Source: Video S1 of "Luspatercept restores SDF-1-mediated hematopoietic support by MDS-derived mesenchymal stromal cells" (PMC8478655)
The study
The authors ask whether the drug luspatercept (lab analog RAP-536), which traps TGF-β family ligands such as GDF-11, acts on bone marrow mesenchymal stromal cells from patients with myelodysplastic syndrome (MDS), and whether this changes how those cells support human blood stem and progenitor cells (HSPCs).

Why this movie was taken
It is the GDF-11 condition of an in vivo migration test; a companion movie shows GDF-11 plus RAP-536. The legend says "GDF-11-treated HSPCs"; by the main text these are human HSPCs co-cultured for 7 days on MDS stromal cells pre-treated with GDF-11. They were labelled with CM-DiI (magenta) and injected into the circulation (about 100 cells, duct of Cuvier) of 48-h-old zebrafish embryos carrying Tg(kdrl:EGFP)s843, which marks the vasculature (green). Single-panel fluorescent confocal time-lapse of the tail region, focused on the caudal hematopoietic tissue (CHT). Recording is stated as 1 h after injection; the printed clock (h:min:sec) runs from 0 to 15:56:00, about 4 min per frame over 240 frames. Scale bar 100 µm.

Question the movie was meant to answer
Where are the injected cells in the tail relative to the vessels, and how do their number, position and movement behave over time?

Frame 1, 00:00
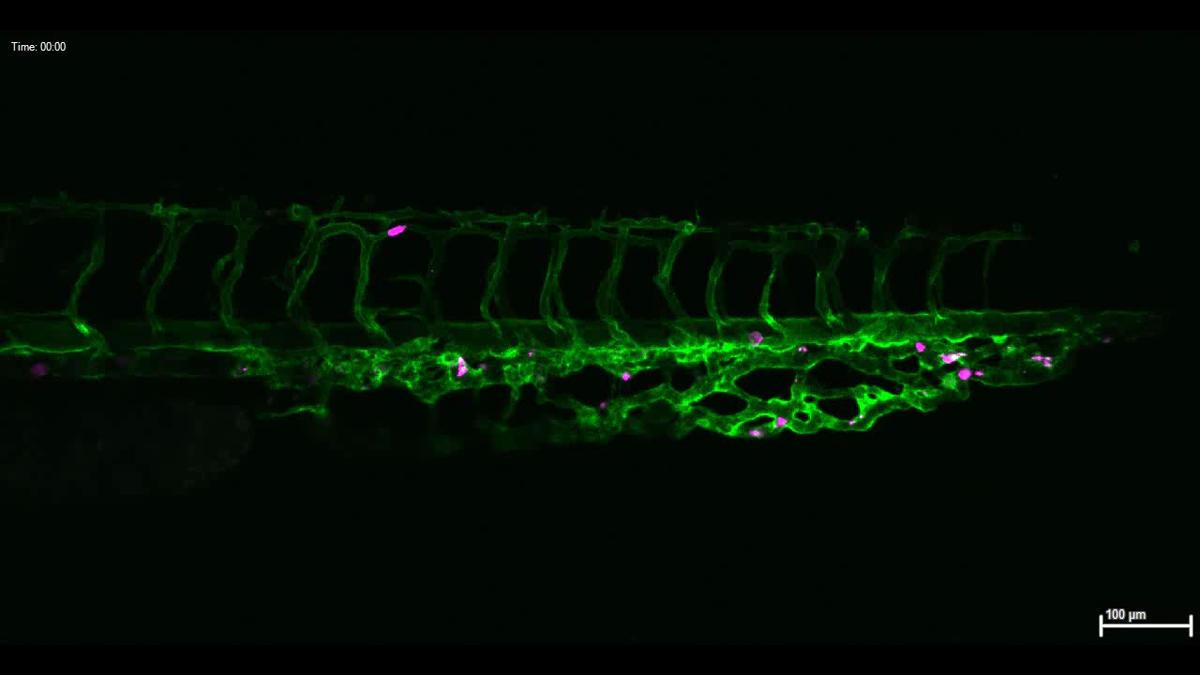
The tail of this two-day-old zebrafish provides a living blood-stem-cell niche. Blood runs caudally in the dorsal aorta, and some passes through the intersegmental vessels to the dorsal longitudinal vessel. It returns through the caudal vein plexus, whose branching, kdrl:EGFP-positive channels surround avascular gaps. This plexus and its stroma form the CHT, the counterpart of mammalian fetal liver. From other work, slow venous flow, endothelial adhesion molecules and Cxcl12 signalling help circulating HSPCs arrest and lodge here. Human cells can probably use part of this machinery. The experiment asks whether prior contact with GDF-11-treated MDS stroma changes how HSPCs lodge and move. The stroma is not in the fish, so any effect must be carried by the HSPCs.

About an hour after injection, human cells have already reached the tail. Roughly a dozen CM-DiI-positive bodies lie mostly in or against the plexus, several clustered near its caudal end, where blood turns from artery to vein. One elongated cell sits in the dorsal vessel, perhaps squeezed by a narrow lumen. The smallest spots may be fragments or dye taken up by host macrophages. One frame cannot separate lodged from passing cells, and overlap with endothelium does not prove whether a cell is inside the vessel.

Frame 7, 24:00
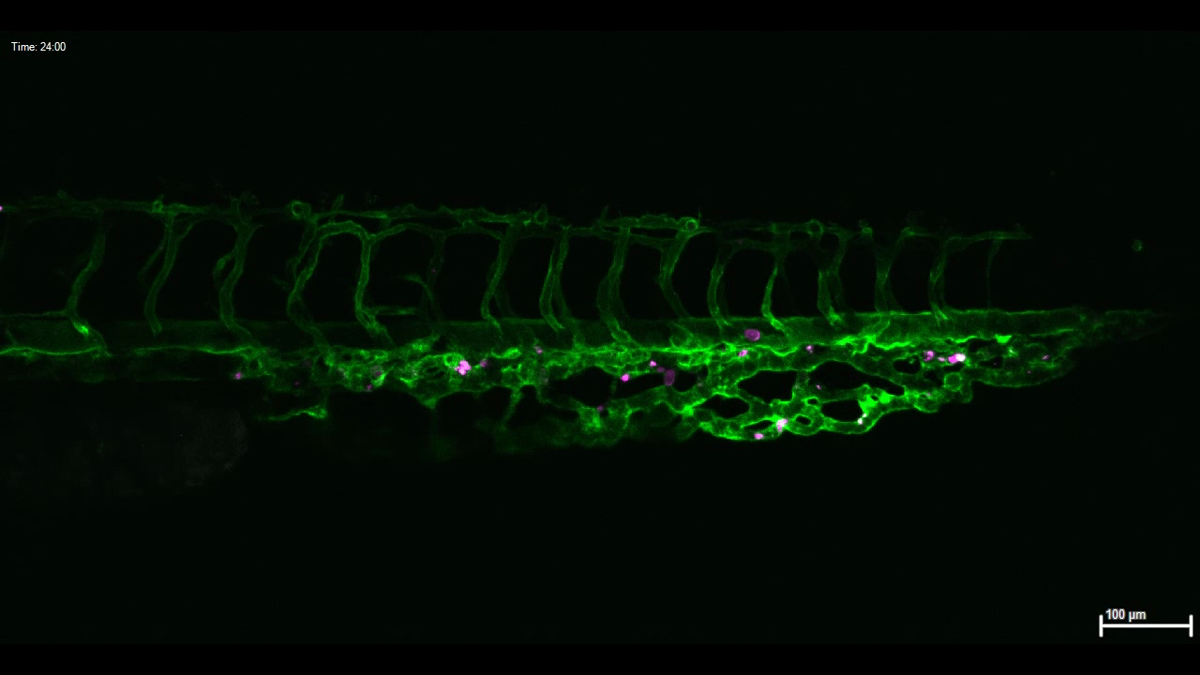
Over these 24 minutes the CM-DiI-positive bodies separate into lodged and transient ones. The lodged ones hold their places in the CHT from frame to frame: the rounded cell by the floor of the aorta, two bodies along the ventral plexus, a cluster farther toward the trunk and one near the caudal turn. Staying put against venous flow suggests adhesion to endothelium or wedging in narrow channels, which these frames cannot tell apart.

Others hold only briefly. The elongated cell in the dorsal vessel stays for at least 4 minutes and is gone by 8, as if briefly jammed and then pushed on. Several bodies at the caudal turn also leave by 8 minutes. A rounded cell fills a ventral channel at 12 minutes and is gone at 16, so this arrest lasted less than 8 minutes. Probably flow carries these cells between frames, so none can be tracked to a new site. The loss at the caudal turn therefore reads as redistribution or washout, not proven death. Nothing yet shows active crawling or exit from the vessels.

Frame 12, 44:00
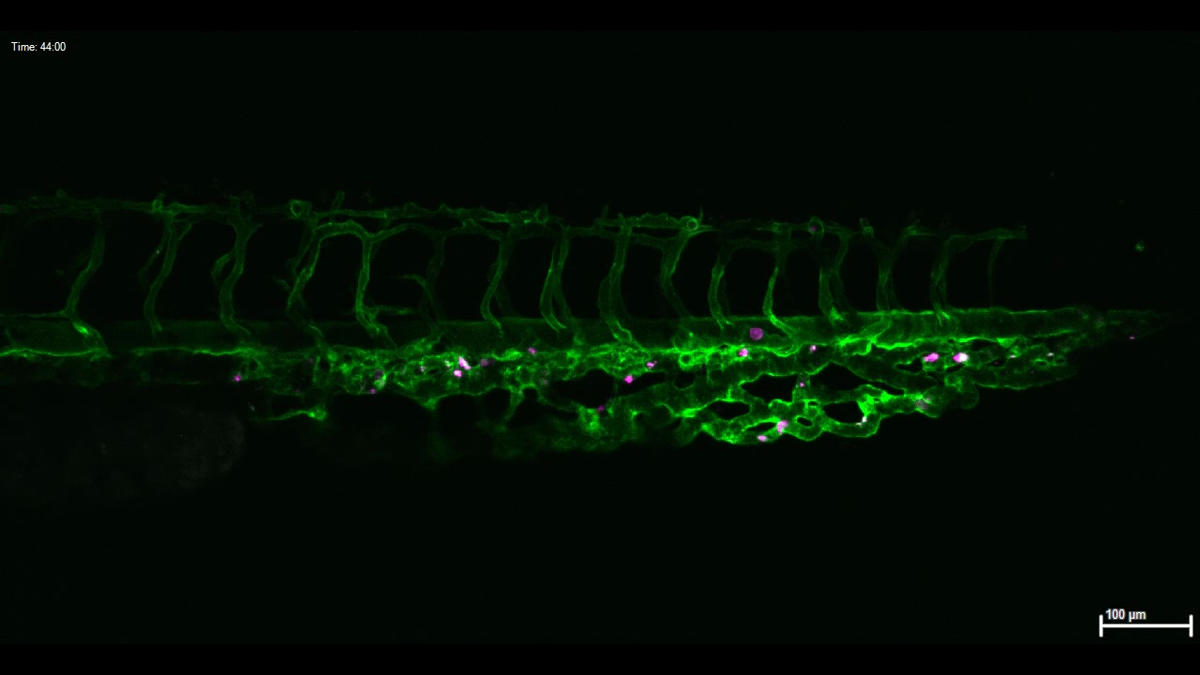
The CHT now holds most of its lodged human cells steadily, while a smaller pool still turns over. The rounded cell by the aortic floor, the ventral pair and the bodies near the caudal turn keep their places for another 20 minutes, which strengthens the case for firm retention. A dim, rounded body becomes clear in the caudal ventral plexus by 32 minutes and stays. It could have drifted in with the venous flow or settled from another channel, but the gap between frames prevents tracing its source.

The trunkward cluster changes from one compact mass into several adjacent bodies, and those near the caudal turn regroup over a few micrometres. Adherent cells shifting, flow nudging them or host macrophages handling labelled material could all explain this. Nothing shows a cell crossing the endothelium, and the kdrl:EGFP-positive vessels keep their layout, so remodelling does not explain the turnover.

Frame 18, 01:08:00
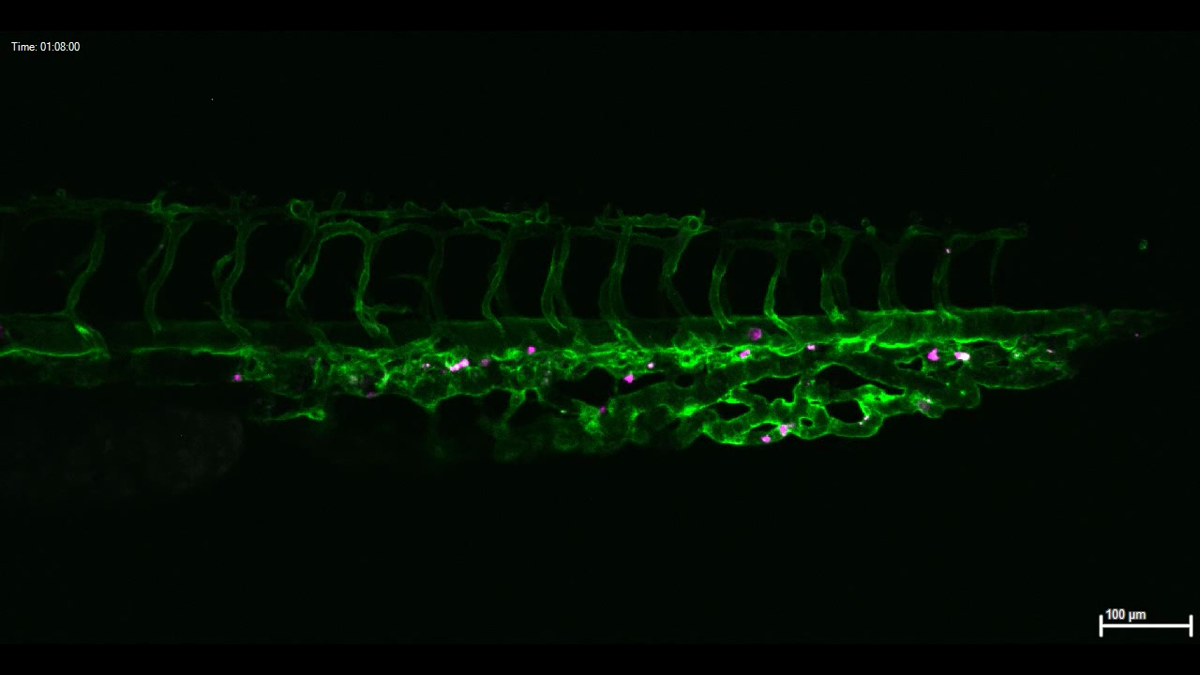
The first candidate for slow, directed movement now appears in an intersegmental vessel near the tail end. A small CM-DiI-positive body, faint at 52 minutes, climbs away from the aorta, covering roughly 50 µm by 60 minutes, then almost stalls. Free blood flow would carry it that distance within seconds, so it is probably crawling along the vessel or being pushed while dragging on the wall. It looks smaller than the main lodged cells, so it may be a labelled fragment or dye inside a host leukocyte rather than a migrating HSPC.

In the CHT, retention still dominates: the aortic-floor cell, ventral pair and caudal-turn bodies keep their sites. The double body at the caudal turn changes outline and ends more compact, and the trunkward cluster draws into a row, suggesting local shape change or jostling without departure. Circulation still delivers material: a body lodges along the aorta at the trunk end by 48 minutes, while a dim one in the plexus shows only at 64.

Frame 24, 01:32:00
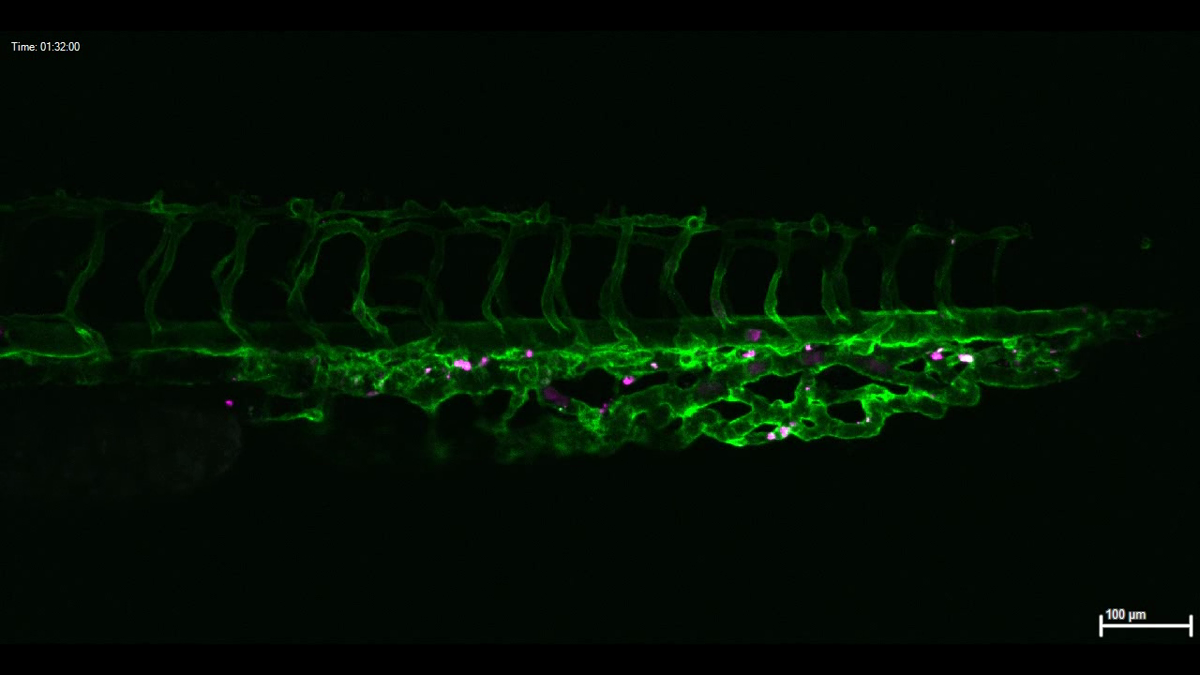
The first candidate for a labelled body leaving the vasculature now appears at the trunk end of the plexus. A small, bright CM-DiI-positive body that had sat against the ventral wall of the vein begins to shift at about 80 minutes. By 84 it lies just over 20 µm away, in tissue without visible kdrl:EGFP signal, where it stays. It leaves a fine labelled speck at its old place on the wall, as a cell pulling away and shedding membrane or debris might. A few µm per minute fits amoeboid crawling, so it may be an HSPC that crossed the endothelium, or a host macrophage carrying label. A faint or out-of-focus vessel there could also mislead.

Elsewhere retention prevails. The aortic-floor and caudal-turn cells hold their sites, and the ventral pair draws together within its channel. The intersegmental body gains only some 10 µm, so its earlier climb has slowed to a creep. Turnover continues: a dim body in the caudal plexus is lost by 72 minutes, and several faint, broad patches appear in the plexus only at 92, probably cells in passage.

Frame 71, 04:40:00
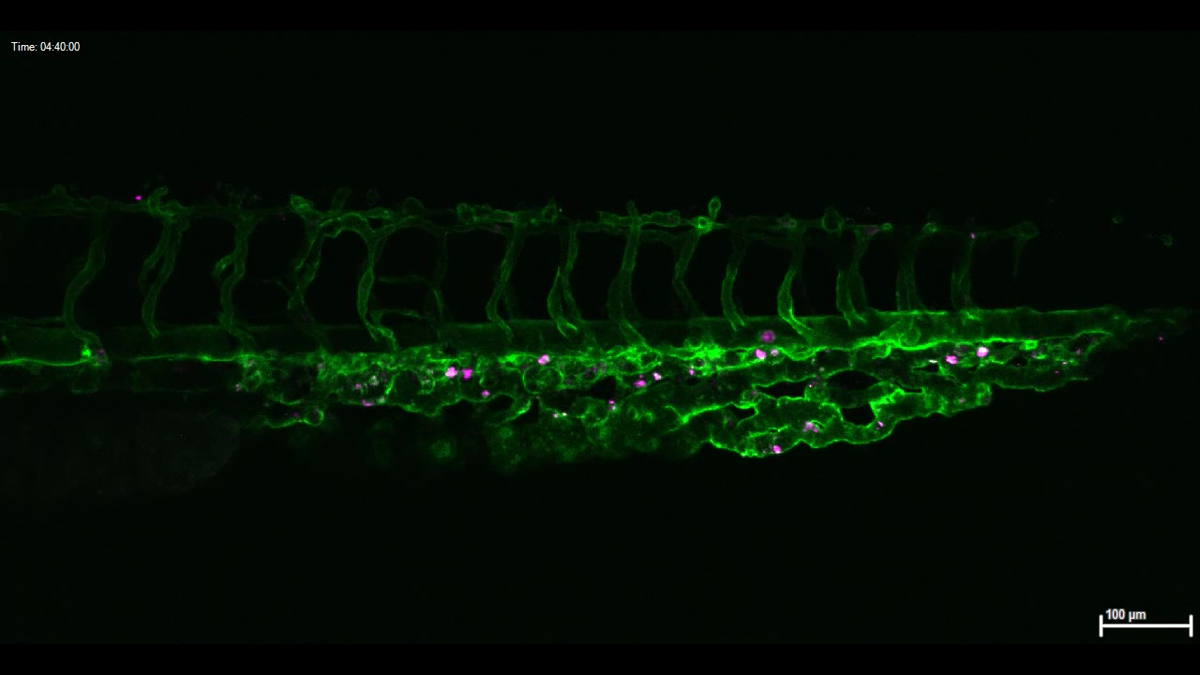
A small CM-DiI-positive body now wanders out of and back over the plexus and then crosses the tail, the clearest directed migration so far. It is the candidate that had moved into tissue ventral to the vein. It waits there until about 2:24, crawls back over the trunkward plexus by 2:48 and lingers. From 3:28 it heads dorsally past the aorta, between two intersegmental vessels, and by 4:40 lies just beyond the dorsal vessel. This last leg covers about 220 µm at 3 µm per minute, fastest as it passes the aorta. Such pauses and turns fit an amoeboid cell. At about 9 µm across it could be an HSPC, but its course away from the CHT makes a host macrophage carrying label at least as likely; in other grafts, zebrafish macrophages engulf human CD34-positive cells within hours (PMC11063059).

A dim, deformable body meanwhile descends a trunkward intersegmental vessel, some 150 µm between about 3:24 and 4:28, probably dragging or crawling down a venous branch far slower than free flow.

Most larger cells stay in the CHT. Large rounded bodies occupy the mid-plexus from 2:28 to 2:44 and then leave, so cells still pass through. The ventral pair parts gradually, reaching about 30 µm by 3:12 and 45 µm by 4:30. Beneath the aortic-floor cell a second body shifts about 30 µm at 4:16–4:20 to sit beside one already there. The caudal intersegmental body stalls.

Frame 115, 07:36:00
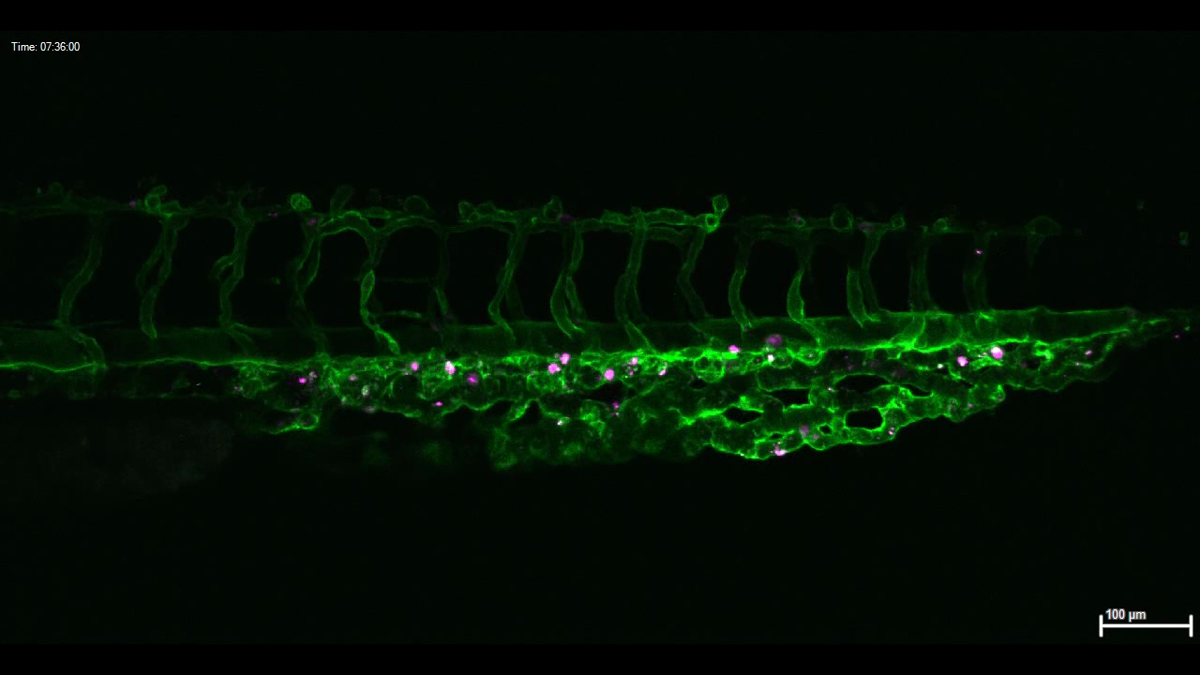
The CHT now gains labelled cells while some lodged ones relocate. The caudal-turn bodies and aortic-floor cell stay put, but beneath the aorta farther trunkward about nine CM-DiI-positive bodies are distinct, compared with five or six before. Arrivals contribute: a large body holds in the mid-plexus from 5:16 for about half an hour, and another lies in the aorta at 6:36, reaches its floor by 7:00 and is still there at 7:32, an arrest in progress. Separating clusters or focus may add to the rise, and no division is seen.

Beneath the aortic-floor cell, two neighbouring bodies overlap by 6:36 and part again at 6:52. The smaller stays, while the larger shifts some 30–40 µm trunkward, reversing briefly on the way. Because both were distinct beforehand, this is neighbours parting rather than one cell splitting. Such stop-and-go movement suggests crawling along the endothelium, although a host macrophage could be carrying the label.

The dorsal extravascular body keeps moving trunkward along the dorsal vessel at about 2 µm per minute and passes out of view by 5:48, so its loss is departure. Circulation still carries labelled cells: at 6:40 bright bodies occupy an intersegmental vessel and the dorsal vessel, and they are gone four minutes later. One moving cell could be captured more than once.

The caudal intersegmental body slips about 15 µm back toward the aorta and holds there, so its climb was not sustained.

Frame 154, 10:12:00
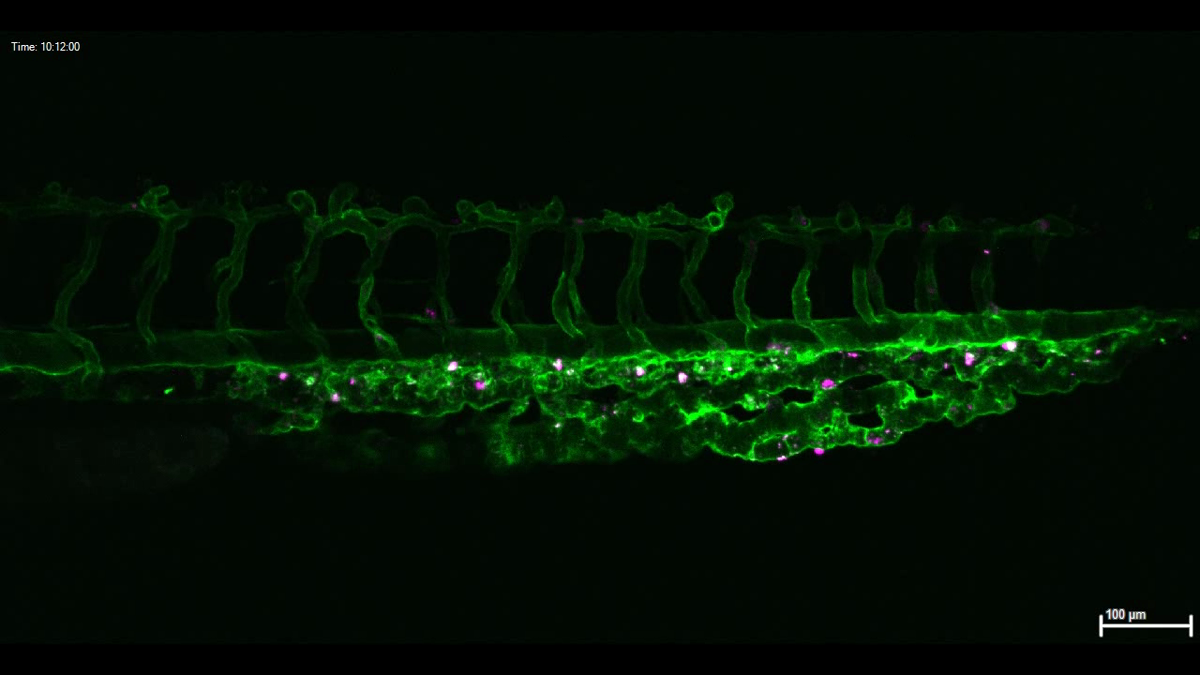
Lodged human cells now diverge: some hold, others relocate, and some probably disintegrate. The caudal-turn cells keep their sites. The bright body that left the aortic-floor site continues trunkward, net about 60 µm, moving mostly between 9:04 and 9:28 at roughly 2 µm per minute before halting, which fits intermittent crawling.

In the ventral channel, the retained CM-DiI-positive body becomes a group of specks by 8:40, and only small remnants persist. The aortic-floor cell also loses about a third of its labelled area and turns granular, so its signal may no longer mark an intact HSPC. Breakdown with uptake by host macrophages is plausible, though focus could contribute.

New rounded bodies join the ventral remnants from about 8:48. One leaves them at 9:44, passes around a small gap in the plexus and by 10:12 lies on or just beyond the outer vein wall, a candidate for exit. A larger body holds in a mid-plexus channel from 9:48 to 10:04. At 10:08 a similar one sits about 110 µm trunkward and the first site is empty, so venous flow probably released and re-lodged it, if it is the same cell.

Above the trunkward plexus, a granular body holds at the aorta beneath an intersegmental vessel from 9:28 to 9:48, then moves dorsally into a thin side vessel, where it holds to 10:12. Nearby, another intersegmental vessel keeps a narrow waist, an early sign of pruning perhaps.

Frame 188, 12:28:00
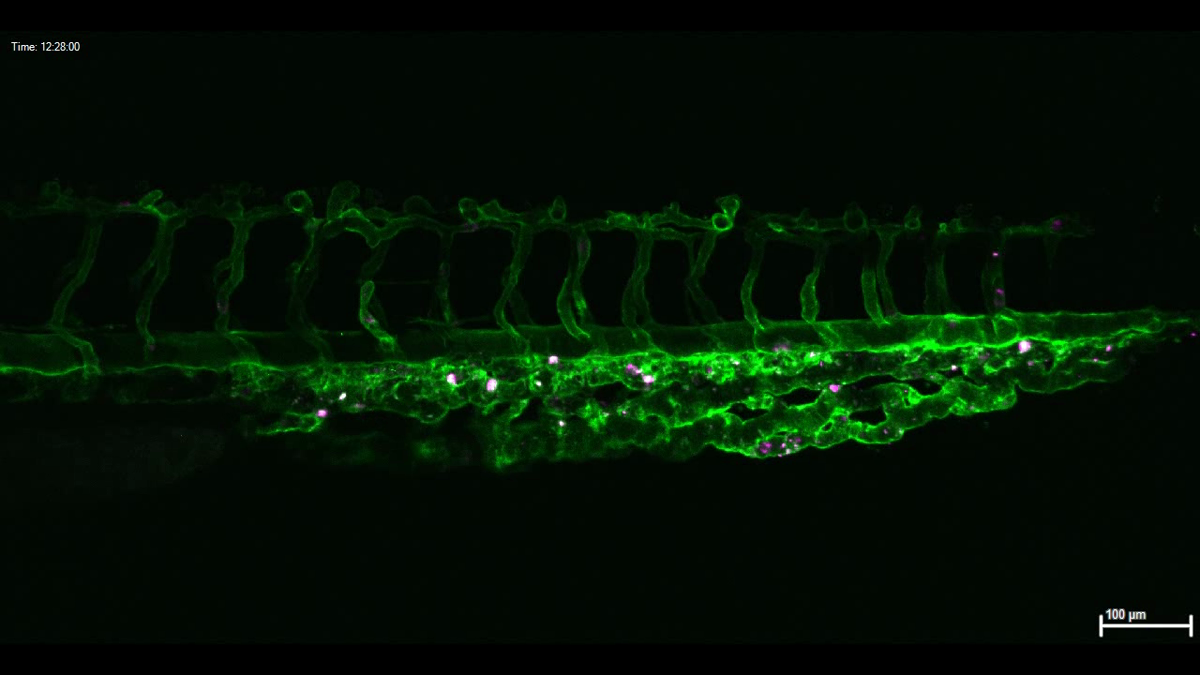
The CHT keeps exchanging its labelled cells, even at sites that look continuously occupied. The mid-plexus body seen at 10:12 is gone by 10:20, after about ten minutes. A different body later takes a place near that site: the one at the outer vein wall. It slips back inside the vein outline by 10:20, so its suggested exit was at most brief. From 11:12 it works along the edge of an avascular gap, rests there from 11:44 to 12:08 and climbs to the mid-plexus by 12:28. Pausing for half an hour and then covering some 30 µm in 12 minutes fits crawling, and its place beside the gap suits a macrophage carrying label as well as an HSPC.

Long retention also proves reversible: between 11:08 and 11:12 one of the two main caudal-turn bodies vanishes. Its neighbour gains no label, so release or washout is likelier than merging. Beneath the mid-aorta, a lodged body leaves its site by 11:52 and may have joined its trunkward neighbour. Ventral CM-DiI specks persist, consistent with continued breakdown or phagocytosis.

A dim body holds at the root of the caudal intersegmental vessel for almost the whole interval and starts to rise only at 12:28.

A trunkward intersegmental vessel is cut down to a blind, rounded stump by about 10:48, with only a thin, faint remnant above. Label collects inside from 11:04, as debris trapped in a stagnant end would. This resembles pruning by lumen collapse described elsewhere in zebrafish (PMC4401649).

